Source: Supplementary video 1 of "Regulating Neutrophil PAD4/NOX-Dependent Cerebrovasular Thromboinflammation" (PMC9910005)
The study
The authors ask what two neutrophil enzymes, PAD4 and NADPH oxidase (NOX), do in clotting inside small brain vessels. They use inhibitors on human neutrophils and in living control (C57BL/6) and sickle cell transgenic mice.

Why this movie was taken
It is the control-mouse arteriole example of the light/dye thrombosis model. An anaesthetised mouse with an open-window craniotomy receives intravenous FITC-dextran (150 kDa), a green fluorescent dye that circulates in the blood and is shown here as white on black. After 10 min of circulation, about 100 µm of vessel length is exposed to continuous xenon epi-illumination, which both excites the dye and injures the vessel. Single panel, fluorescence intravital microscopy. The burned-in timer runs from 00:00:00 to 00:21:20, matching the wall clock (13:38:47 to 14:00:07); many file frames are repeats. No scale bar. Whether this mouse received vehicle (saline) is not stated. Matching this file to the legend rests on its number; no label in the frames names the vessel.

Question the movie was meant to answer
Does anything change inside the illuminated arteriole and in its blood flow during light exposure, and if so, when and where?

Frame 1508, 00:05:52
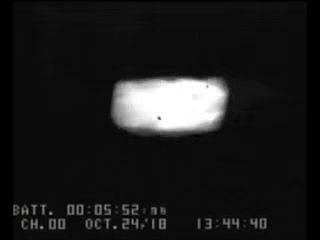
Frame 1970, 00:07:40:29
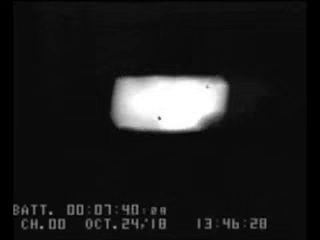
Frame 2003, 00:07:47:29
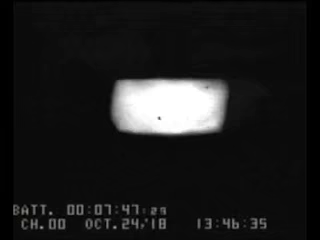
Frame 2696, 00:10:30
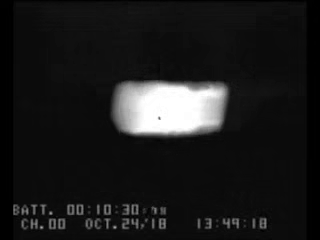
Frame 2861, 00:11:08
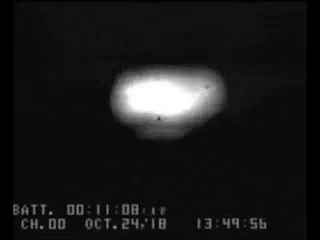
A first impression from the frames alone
One injured segment, but nearly all aggregation happens at its probable downstream end. Seen: from about 4:18 to the end, nearly every defined dye-excluding mass forms at, or slides to, the same end, while the other half stays bright with only fringes and axial streaks. Known: ADP, thromboxane and thrombin are carried downstream, and platelets gain activation time as they cross an injured wall. Inference: the platelet response may depend on distance travelled over injured endothelium, not only on local light dose. If so, lesion length would be a hidden variable when occlusion times are compared between vessels or genotypes. Uneven illumination, a branch mouth or local geometry could also explain it.

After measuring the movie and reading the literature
Clots gather at the lit segment's downstream end
In 4 of 4 movies the lit stretch of brain vessel ends up darker at the end towards which loose clumps drift, and that end swaps sides between an arteriole and a venule filmed minutes apart, so fixed uneven lighting is not the main cause; why clumps gather there is untested.

Light on dye-filled blood injures about 100 µm of a brain vessel, and clotting might be expected anywhere along it. In the control arteriole it is lopsided. The two ends begin equally bright (165 and 169); by the last minutes 76% of the right-most sixth has lost over a quarter of its signal, against 0.8% of the left-most. These ends are the least saturated parts, so clipping does not create the contrast.

Which end is downstream? Red cells cannot be resolved, so this is inferred from the clumps. They roll right over a few seconds, leave, and the lumen clears. Cross-correlation gives the same direction, its shift doubles when the interval doubles, and it is zero before clots form. In 4 of 4 movies the darker end is the end towards which clumps drift. Measured in the bright half alone, drift has the same sign in all four but is significant in only two.

The best control is accidental. The control arteriole and venule were filmed two minutes apart, and dark end and drift are both reversed between them. A fixed light gradient cannot do that, although the venule's downstream end was somewhat dimmer from its first frames (153 vs 199).

Do clumps form downstream, or only collect there? This is the part of the finding that is not established. In the arteriole 39 of 58 events moved downstream and 6 upstream, and in the sickle venule a mid-segment mass slid to a branch mouth. First appearance leaned downstream at two thresholds (34 vs 13 and 35 vs 12, downstream vs upstream third) but was nearly even at the most sensitive (23 vs 20). It leaned downstream at every threshold only in the sickle venule, and failed in the sickle arteriole, where focus flicker dominates. Simple transport plus lodging, with bleaching of slow plasma late on, could explain what is seen. Activation that builds with distance, and lesion length as a hidden variable, remain possible but untested: no movie changes the lit length.

The source paper scores onset and stop times only. Figures 3 and 5 print end frames showing the pattern without comment, and the supplement adds nothing on position. The nearest opened paper shows upstream-primed platelets sticking more downstream in a flow chamber; another models patch size against clot initiation. What is left as new is descriptive: four light/dye vessels, one side reversal, mechanism unknown. Shifting or shortening the aperture along one vessel, with labelled platelets and red cells, would settle it.

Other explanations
1. Fixed uneven light or camera response as main cause: 0.05. For: the profile peaks mid-segment. Against: Video 1 end sixths start equal (165, 169) and the dark side reverses in Video 2 of the same session.
2. Pure transport, with formation anywhere: 0.5, now the leading simple account. For: 39 of 58 events move downstream and 6 upstream; a Video 4 mid-segment mass slides to a branch mouth; at the most sensitive threshold first appearance is nearly even in the main movie (20 vs 23) and reversed in Video 2 (23 upstream third vs 17 downstream, both windows pooled). Against: at 12% and 18% the main movie leans downstream (34 vs 13; 35 vs 12). The low-threshold upstream events may be focus flicker at the inlet edge, which cannot be separated here.
3. Photobleaching of slow plasma along the lit path as main cause: 0.15; as a contributor late in the films, likely. For: smooth late gradients (Video 2 46 to 161 along the segment). Against as sole cause: sharp-edged moving masses appear downstream while flow clears the lumen.
4. Branch or local geometry: 0.1. For: a branch sits in the downstream half of Video 4. Against: none seen in Videos 1 and 2, though unlit surroundings would hide it.
5. Focus or drift artefact: 0.03 for the end state. The no-clot control shows no downstream loss. It does affect the event counts, above all in Video 3.

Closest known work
Nearest opened: PMC5409849. Platelets exposed to an upstream agonist patch stick more downstream in flowing whole blood. Same: downstream enhancement by upstream exposure. Differs: flow chamber, separate patches; here a continuous light injury in living vessels, where mechanism is untested.
PMC7390270 (opened): model of clot initiation time against patch size at fixed shear. Same: injury size as a variable. Differs: simulated venous coagulation.
PMC3788741 (opened): simulation plus laser-injured mouse arterioles; stagnation zones lie both upstream and downstream of a thrombus, so flow alone need not favour one side. Differs: flow around one thrombus, not position within a lesion.
PMC7697101 (opened): same cerebral light/dye assay, related group; onset and cessation times only in the passages read.
PMC6992450 (opened): pial photothrombosis; no position within the lit zone in the passages read.
PMC4621855 (injury size and occlusion threshold): known only from PMC7390270's reference list; could not be opened.
Left as new: the descriptive match of dark end and drift in 4 of 4 light/dye vessels, including one side reversal. Ten searches of open titles and abstracts found no such map; that is limited coverage.

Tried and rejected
Fixed light gradient: rejected as main cause. Saturation for the end-to-end contrast: rejected. Chance drift: rejected by sign flips in 4 of 4. Gain: burned-in text constant at 115-118, which does not exclude gain applied before the overlay; normalised values used.
Went against my reading: (1) first appearance is threshold-dependent in Videos 1 and 2 and fails in Video 3, where 10 of 17 events at 12% lie in the inlet sixth and its occupancy is equal at both ends (0.263 vs 0.239). (2) Bright-half drift not significant in Videos 1 and 3. (3) Video 2 events move almost equally both ways at 12% (25 downstream, 21 upstream). (4) Video 2 has a persistent mass at its upstream corner (frames 1101-1171). (5) Video 4's large early mass is first seen mid-segment. (6) Video 2's downstream end was already dimmer at the start (153 vs 199), so part of its gradient predates filming or is optical. (7) The main movie's no-clot window also has some right-end events (at 12%, 4 of 10 in the last sixth).

